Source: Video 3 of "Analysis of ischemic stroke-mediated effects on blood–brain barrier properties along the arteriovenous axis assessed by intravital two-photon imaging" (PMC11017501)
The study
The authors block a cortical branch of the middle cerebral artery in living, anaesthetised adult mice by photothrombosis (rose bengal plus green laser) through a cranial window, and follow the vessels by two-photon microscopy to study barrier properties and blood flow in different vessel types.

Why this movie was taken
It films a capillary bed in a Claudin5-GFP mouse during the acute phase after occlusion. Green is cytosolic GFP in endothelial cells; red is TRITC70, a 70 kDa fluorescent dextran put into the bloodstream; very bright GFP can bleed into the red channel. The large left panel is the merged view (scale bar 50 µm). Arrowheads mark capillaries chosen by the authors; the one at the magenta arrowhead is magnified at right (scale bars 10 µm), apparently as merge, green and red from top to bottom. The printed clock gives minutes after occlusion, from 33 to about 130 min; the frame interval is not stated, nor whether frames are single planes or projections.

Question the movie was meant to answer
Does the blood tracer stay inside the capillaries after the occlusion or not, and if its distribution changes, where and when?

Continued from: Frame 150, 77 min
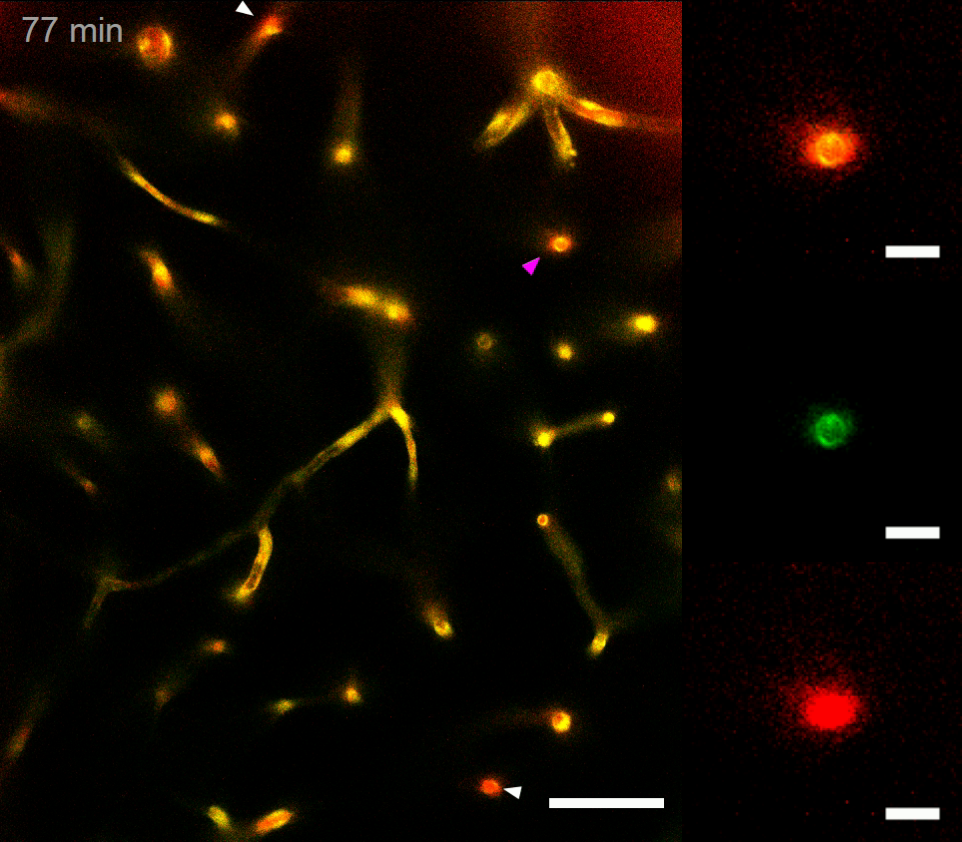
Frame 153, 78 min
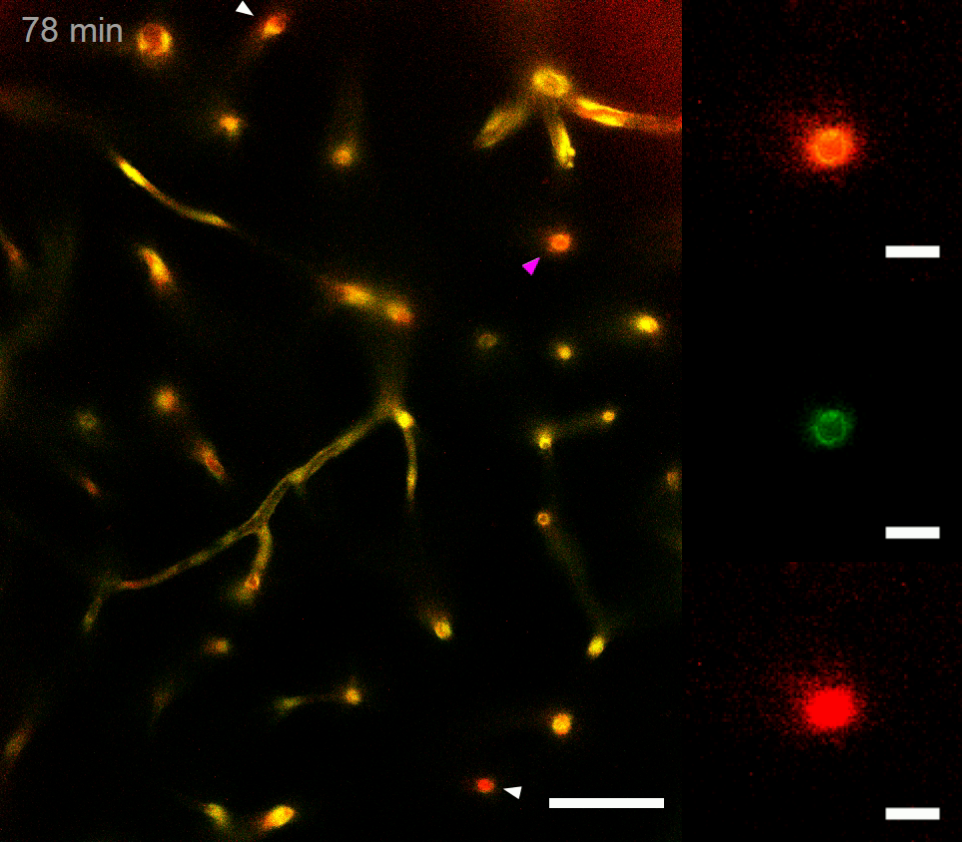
The capillary barrier opens no further in this minute; the tissue mostly shifts in depth. The branching vessel's main stretch regains GFP and tracer together while its side branch shrinks toward a cross-section, which confirms that its earlier fading was neither plasma loss nor endothelial damage.

The shift helps to test the suspected leak. At the magenta-marked capillary, the endothelial ring stays closed but becomes dimmer and slightly wider, and the tracer fringe remains outside it, still heavier on the same side. An oblique plasma-filled segment would probably move or change shape with depth, so dextran lying beside the wall becomes somewhat more likely, though the shift is small. The capillary looks richer in tracer mainly because GFP falls, so this is not faster leakage.

The lower arrowhead capillary stays tracer-rich but loses its wider rim, so my suggestion of a second leak site there weakens. The top arrowhead's tail also shortens and dims, again fitting plasma in an oblique segment.

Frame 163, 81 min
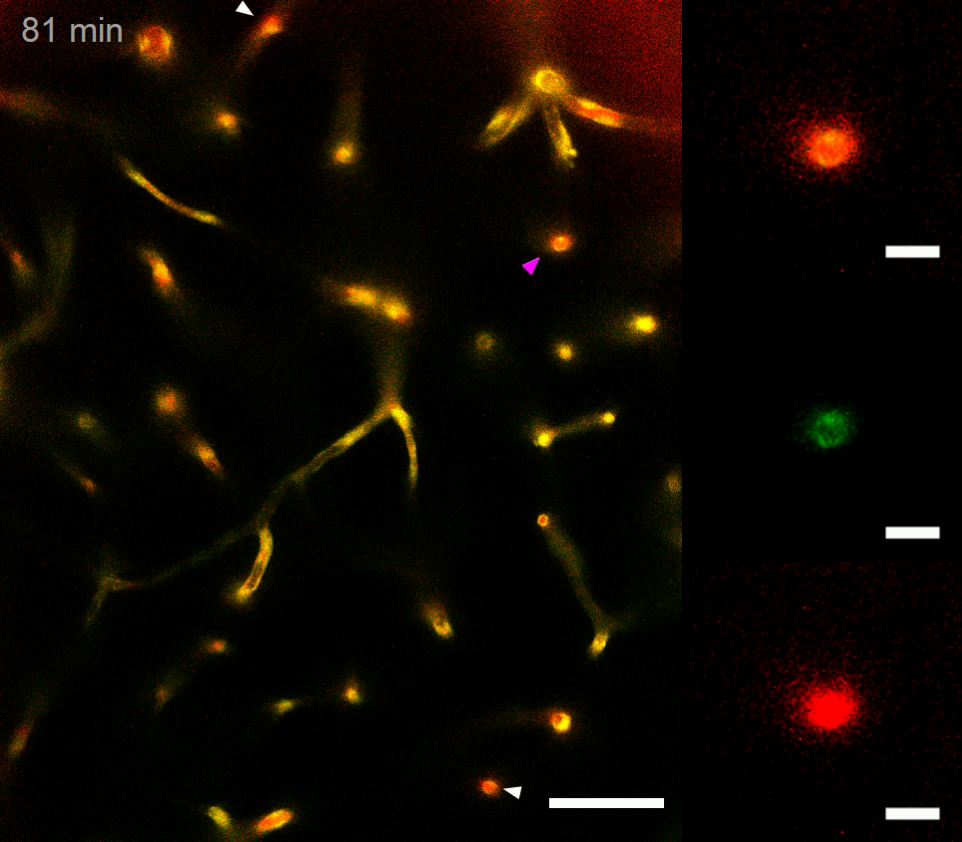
The barrier shows no further opening between 78 and 81 min, and the change is again mostly in sampled depth. In the branching vessel, the far stretch loses GFP and tracer together while its side branch lengthens into a tube with GFP-lined walls and tracer held between them, so that segment still contains its plasma.

At the magenta-marked capillary, the endothelial ring blurs into a patchy disc, but the tracer fringe keeps its extent and heavier side. Blur alone should have spread the fringe as the wall lost focus, so its stability modestly favours dextran already lying beside the vessel, with little more crossing. An oblique segment is not excluded.

The lower arrowhead capillary becomes less tracer-dominated without gaining a halo, and the central pair's outer end loses its tracer excess, which weakens the leak I had revived there. The top arrowhead's tail lengthens again along the vessel, as plasma in an oblique segment would.

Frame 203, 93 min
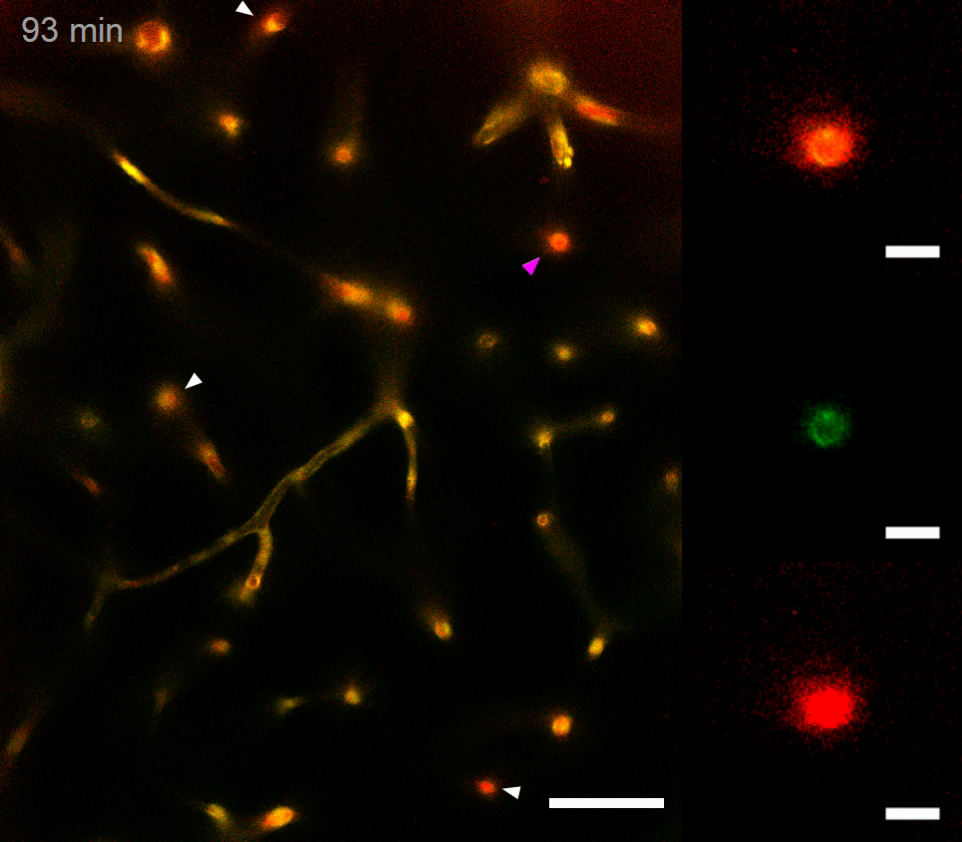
Dextran may still be lodged beside the magenta-marked capillary. Its endothelium sharpens again into a closed GFP ring between about 87 and 91 min, yet the tracer fringe stays outside it, slightly denser and still heavier on the same side. With the wall resolved again, blur is harder to blame; the intact ring and lack of a plume fit slow passage through or between living cells better than rupture. At about 89 min, though, the background of both signals steps up between two frames, so small rises in tracer around that time are not trustworthy.

The lower arrowhead capillary stays tracer-dominated, as it has been since about 40 min, and its GFP falls further without a spreading halo. The capillary newly marked from about 90 min has diffuse tracer around weak GFP, but it looked much the same at 81 min, so this is a possible leak rather than a fresh opening.

On the middle branch near the corner, the second rounded endothelial body brightens, so two GFP-filled bulges of about 3-4 µm now sit side by side on the wall. At 93 min many capillaries shift toward tracer together while the branching vessel's far stretch returns and its side branch shortens. That fits a change in depth, not sudden failure across the bed. The corner haze dims rather than accumulating.

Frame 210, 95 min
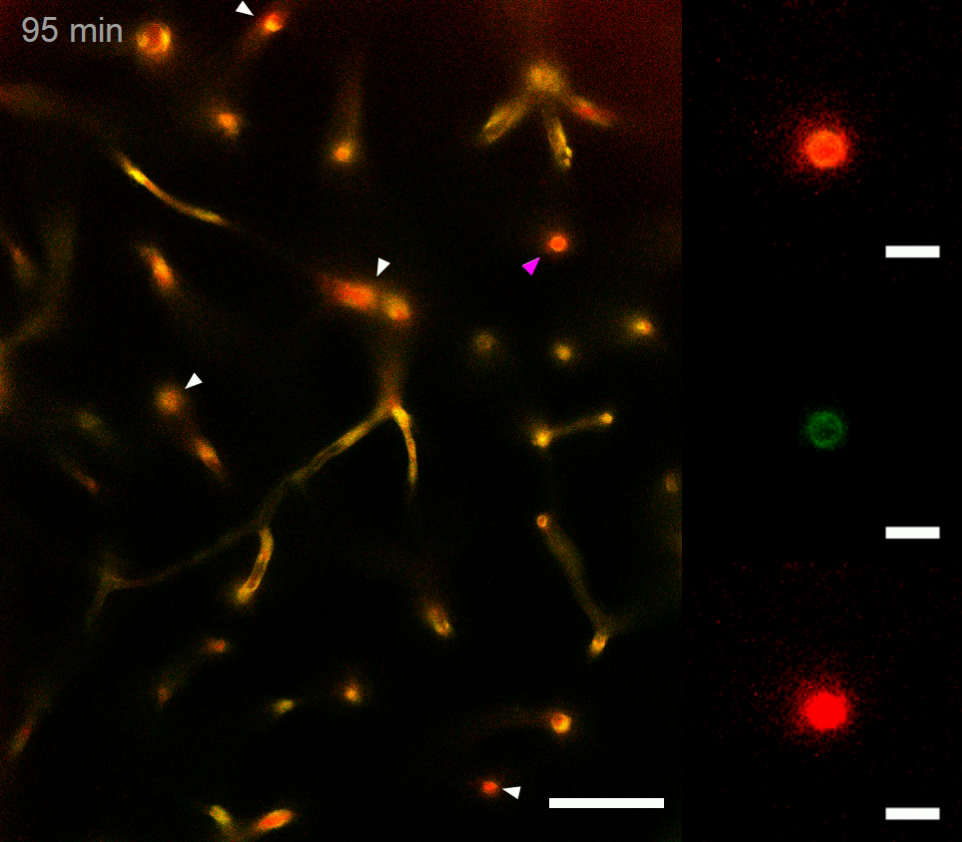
The outer profile of the central pair is now the most suspicious site. Its tracer becomes dominant over GFP within the 93 min frames and stays so to 95 min, spreading diffusely, while its partner keeps more GFP. Dextran may be seeping through this stretch of wall. However, the tracer lengthens along the capillary's own course, where plasma in an oblique segment would also lie, and the sampled depth is changing: the branching vessel's far stretch loses GFP and tracer together as its side branch lengthens, and the corner haze drops by almost half. This profile also looked much like this, with a still stronger halo, before 49 min.

The magenta-marked endothelium resolves into a thin, closed GFP ring around a tracer-filled lumen. Tracer still surrounds it and keeps its heavier side, but the fringe dims and narrows by about a tenth within two minutes. Leaked dextran would probably not clear this fast, so part of the fringe seen earlier depended on the sampled depth. Slow seepage remains possible, but it is not advancing here. The lower arrowhead capillary gains no halo.

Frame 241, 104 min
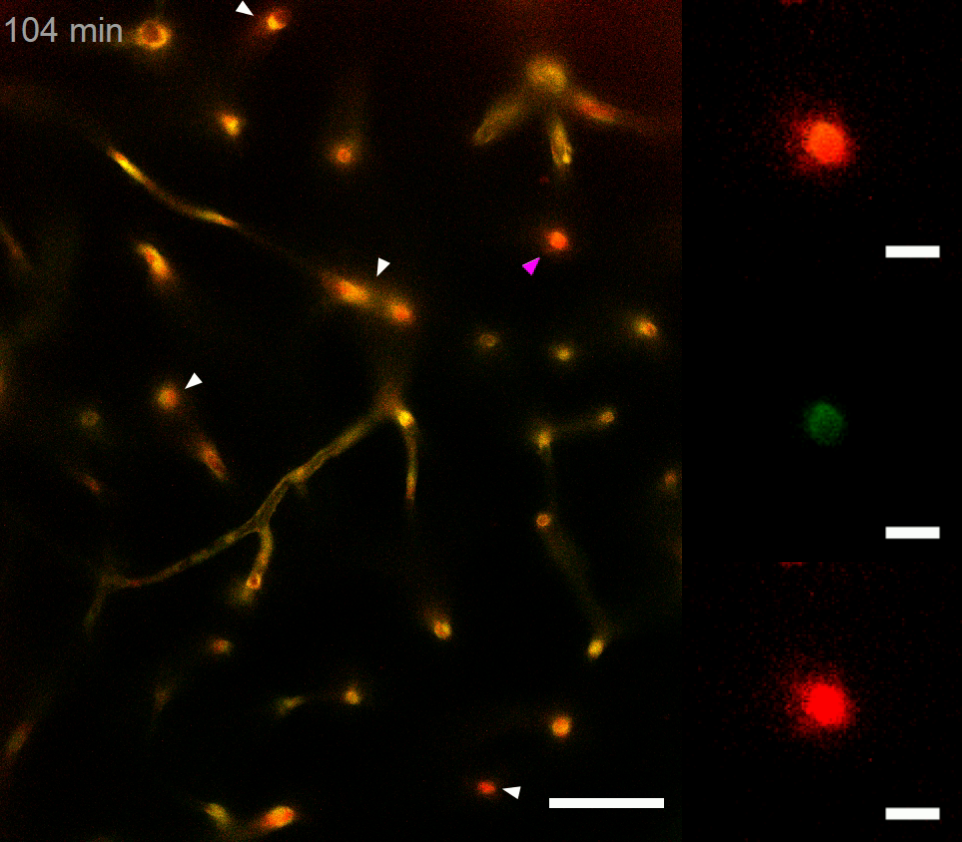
The central pair's excess tracer proves to depend on the sampled depth. Its outer capillary stays tracer-dominated until about 99 min, then its endothelial GFP becomes more prominent and the diffuse tracer shrinks back to a narrow profile by 104 min. Plasma in an oblique segment would behave this way, but so would fixed dextran leaving the sampled depth, so the fading does not settle the question. The branching vessel shows the shift: its far stretch regains GFP-lined walls as its side branch shortens to a ring.

At the magenta-marked capillary, the endothelial ring blurs into a GFP disc by 104 min and the tracer fringe changes its heavier side: the side that had been strong since 33 min weakens relative to the opposite one, with little change in overall extent. Dextran trapped in tissue should not swap sides within minutes, so much of this lopsidedness comes from the vessel's slant or the sampled depth. A faint tracer patch without matching GFP flickers between this capillary and the branching vessel near the corner. It is clear at 93 and 104 min but nearly absent at 99 min, brightening when that deeper or shallower layer is sampled, so it is probably a static deposit or a barely sampled vessel. The lower arrowhead capillary gains no halo.

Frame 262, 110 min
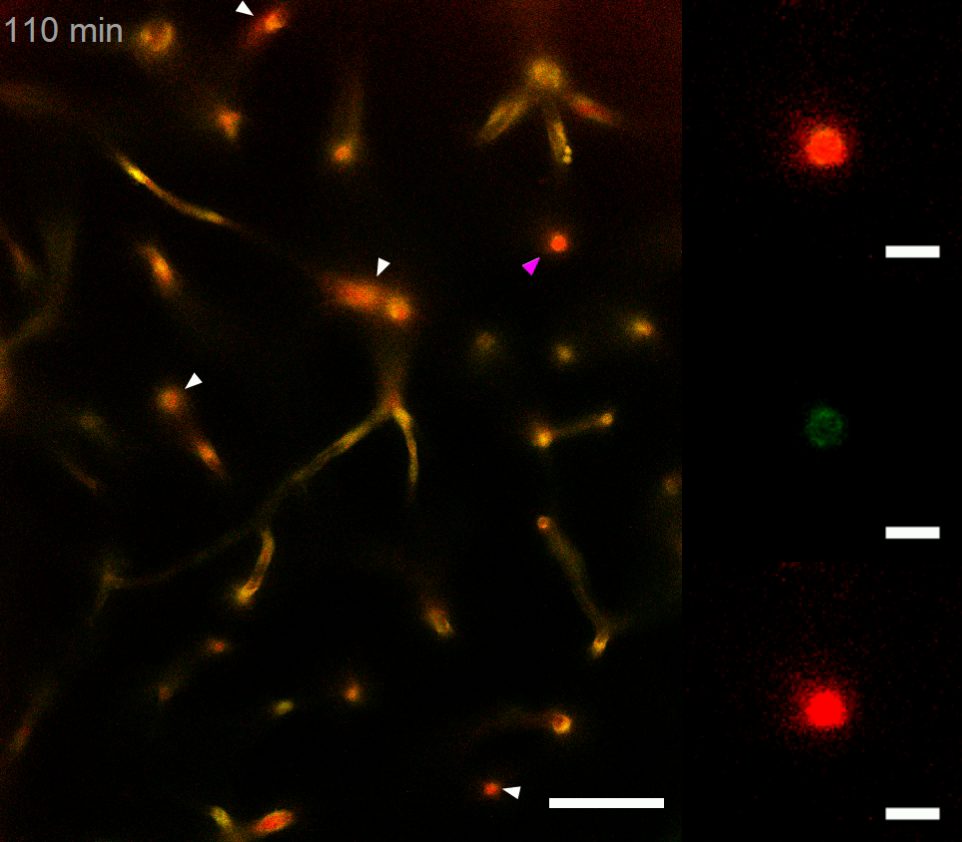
The capillary bed shows no definite new opening; by about 106 min the sampled depth has moved back toward that seen at 95 min, and it only fluctuates to 110 min. The branching vessel's far stretch loses GFP and tracer together, while its side branch lengthens into a GFP-walled tube.

With that change, the outer capillary of the central pair again becomes broad and tracer-rich, then fluctuates to 110 min without steady growth. Its return at this depth fits plasma in an oblique segment, but dextran lodged there would also reappear.

At the magenta-marked capillary, the endothelium resolves from a disc into a dim, closed GFP ring. Tracer still extends past it, slightly narrower than at 104 min, and its heavier side swings back to the one favoured before. This confirms that depth, more than fresh leak, shapes the fringe, and any seepage is slow or stalled. The faint patch nearby comes and goes rather than accumulating, and the lower arrowhead capillary keeps its tracer compact. The two rounded endothelial bodies on the middle branch near the corner persist through these depth shifts, so they are not a passing focus effect.

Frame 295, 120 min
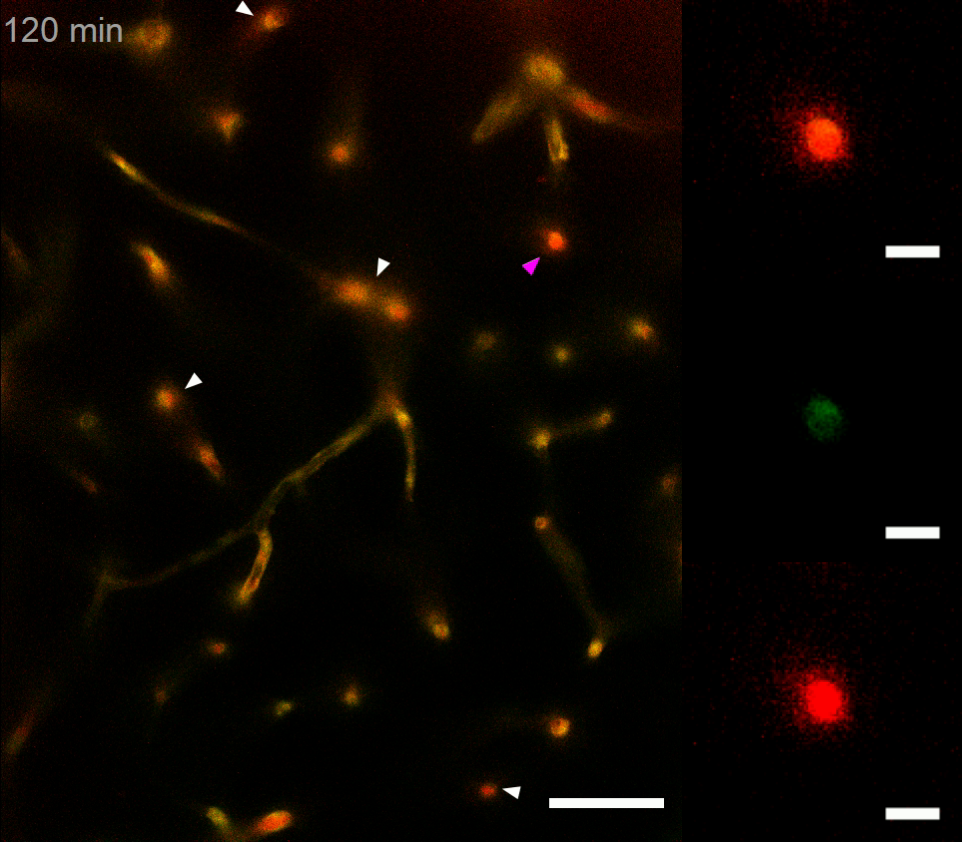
The barrier still shows no new opening over these ten minutes, and no leak site grows steadily. The sampled depth keeps jittering: the faint tracer patch beside the corner vessel brightens and fades several times, and by 115-120 min the long branching vessel's main stretch shows paired GFP walls while its side branch holds tracer between them.

The central pair's outer capillary loses part of its diffuse tracer and ends with GFP more prominent, with its inner partner similarly tinted. Its excess therefore still varies with depth, leaving plasma in an oblique segment and lodged dextran both possible.

At the magenta-marked capillary, the endothelium stays a compact profile, its GFP ring filling in toward a disc. The tracer fringe persists beyond it at much the same extent, but its weak side is again the one seen at 104 min. Dextran may have collected there, yet any further passage through the wall is too slow to see. The lower arrowhead capillary dims without a halo, and the top arrowhead's tail fades. On the corner vessel's middle branch, the two rounded bodies begin to merge with the wall outline, as retracting blebs would, though tissue movement could do the same.

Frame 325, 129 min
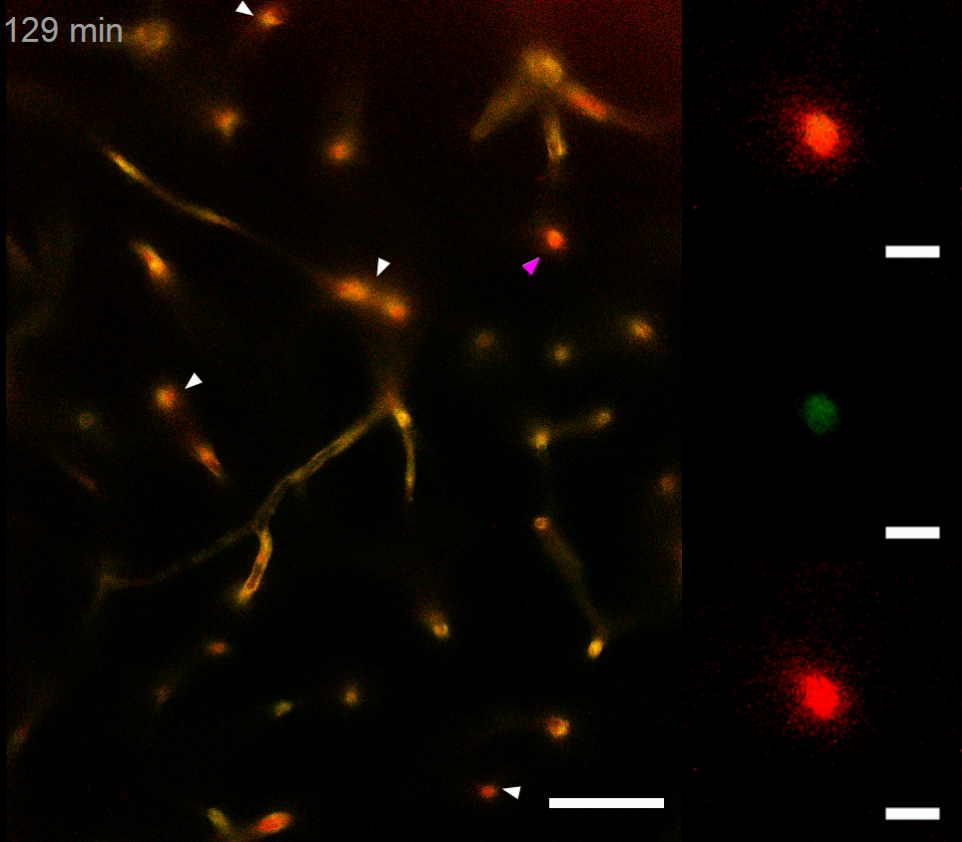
The capillary barrier shows no new opening between 120 and 129 min, and this stretch is informative because the sampled depth shifts only a little: the long branching vessel keeps its paired GFP walls and its side branch stays a tracer-filled tube throughout.

At the magenta-marked capillary, the endothelium remains a compact, dim GFP disc while tracer still extends past it, weakest on the same side as at 120 min. The fringe stays about 13 µm across. GFP bleed-through is an unlikely source, since the GFP here is weak and has no matching fringe. Dextran may lie beside this wall, but any further passage must be very slow, stopped, or balanced by clearance. Plasma in a slanting segment is still not excluded, because the fringe's heavier side has followed depth.

The central pair keeps its modest tracer excess, and the lower arrowhead capillary stays compact. On the corner vessel's middle branch, the two rounded endothelial bodies flatten against the wall and are no longer separate by about 125 min, so they have either been drawn back or left the sampled depth. Over the whole movie, then, most capillaries retain the 70 kDa tracer, with at most slow, local leakage at a few sites and no sudden bed-wide failure.

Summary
Endothelial cells, sealed by claudin-5-containing tight junctions and sparing in vesicle traffic, normally keep a 70 kDa dextran in the plasma. Occlusion starves them of flow and oxygen, which in other stroke work raises vesicle transport from about 6 h and visibly damages junctions near 48 h (PMC8432094), both later than this movie. Here most capillaries still hold tracer within or close to their GFP-marked walls from 33 to 129 min, with no sudden bed-wide failure.

Tracer already extends past the endothelium at 33 min at the magenta-marked capillary, the central pair and the lower-right capillary. The lower-right halo loses about two thirds of its strength by 48 min. The central pair's halo is strongest at 33-40 min, falls in one step at 49 min, returns at 93-99 min and fades by 104 min. At the magenta-marked capillary the fringe is lopsided from the start, spans about 12-14.5 µm throughout with no net growth, and swaps its heavier side between 99 and 104 min as the sampled depth shifts. Its endothelium stays a compact profile, a closed GFP ring whenever well resolved, so rupture is unlikely.

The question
The movie answers this partly. Most capillaries retain tracer, and no leak is shown to grow. The best candidate is the magenta-marked capillary, where tracer lies outside a resolved GFP ring at 77 and 87-91 min; its dependence on depth leaves a slanting plasma-filled segment open. The central pair is a weaker candidate, and the capillary marked in the left half from about 90 min and the lower one are weaker still. Focal leakage of this kind would fit earlier photothrombosis work, in which a 70 kDa dextran escapes capillaries mainly near pericyte bodies (PMC7830159).

Onset cannot be dated: haloes are present at 33 min and no pre-occlusion frame is shown. Depth shifts, blur, tracer saturation, falling GFP and changes in recording at about 59 and 89 min prevent measurement of leak rate or route.

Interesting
1. Rounded, GFP-filled bodies about 3-4 µm across appear on one branch of the corner vessel: one bulges by about 68-74 min, a second follows, both persist through depth shifts, and by about 125 min they are no longer separate. Endothelial blebbing under ischaemic stress is possible, with low to moderate confidence. Test: volume stacks with a membrane label.

2. Endothelial GFP falls across much of the bed, by roughly 60-70% in several capillaries, while tracer holds up better in many. Bleaching, acid quenching, protein loss and depth could all contribute; recoveries at 49 min show that bleaching is not the whole story. Test: sham imaging at equal laser dose.

3. A very faint diffuse tracer signal between capillaries rises in the tissue nearest the large vessels after about 89 min, while background GFP falls and the corner haze halves. Slow, diffuse extravasation could do this, but the rise is tiny and partly coincides with the recording change; low confidence. Test: fixed-gain imaging with a larger tracer as control.

4. The bed stretches by about 2.6% along one axis but shortens about 1% across it. Uniform swelling would expand both, so tilt, depth drift or one-sided pushing by oedema are likelier.

5. The large vessel beside the top arrowhead fills uniformly with tracer for a minute or two at 35 min, then darkens. Blood cells may be stalling and clearing. Test: line scans with labelled cells.

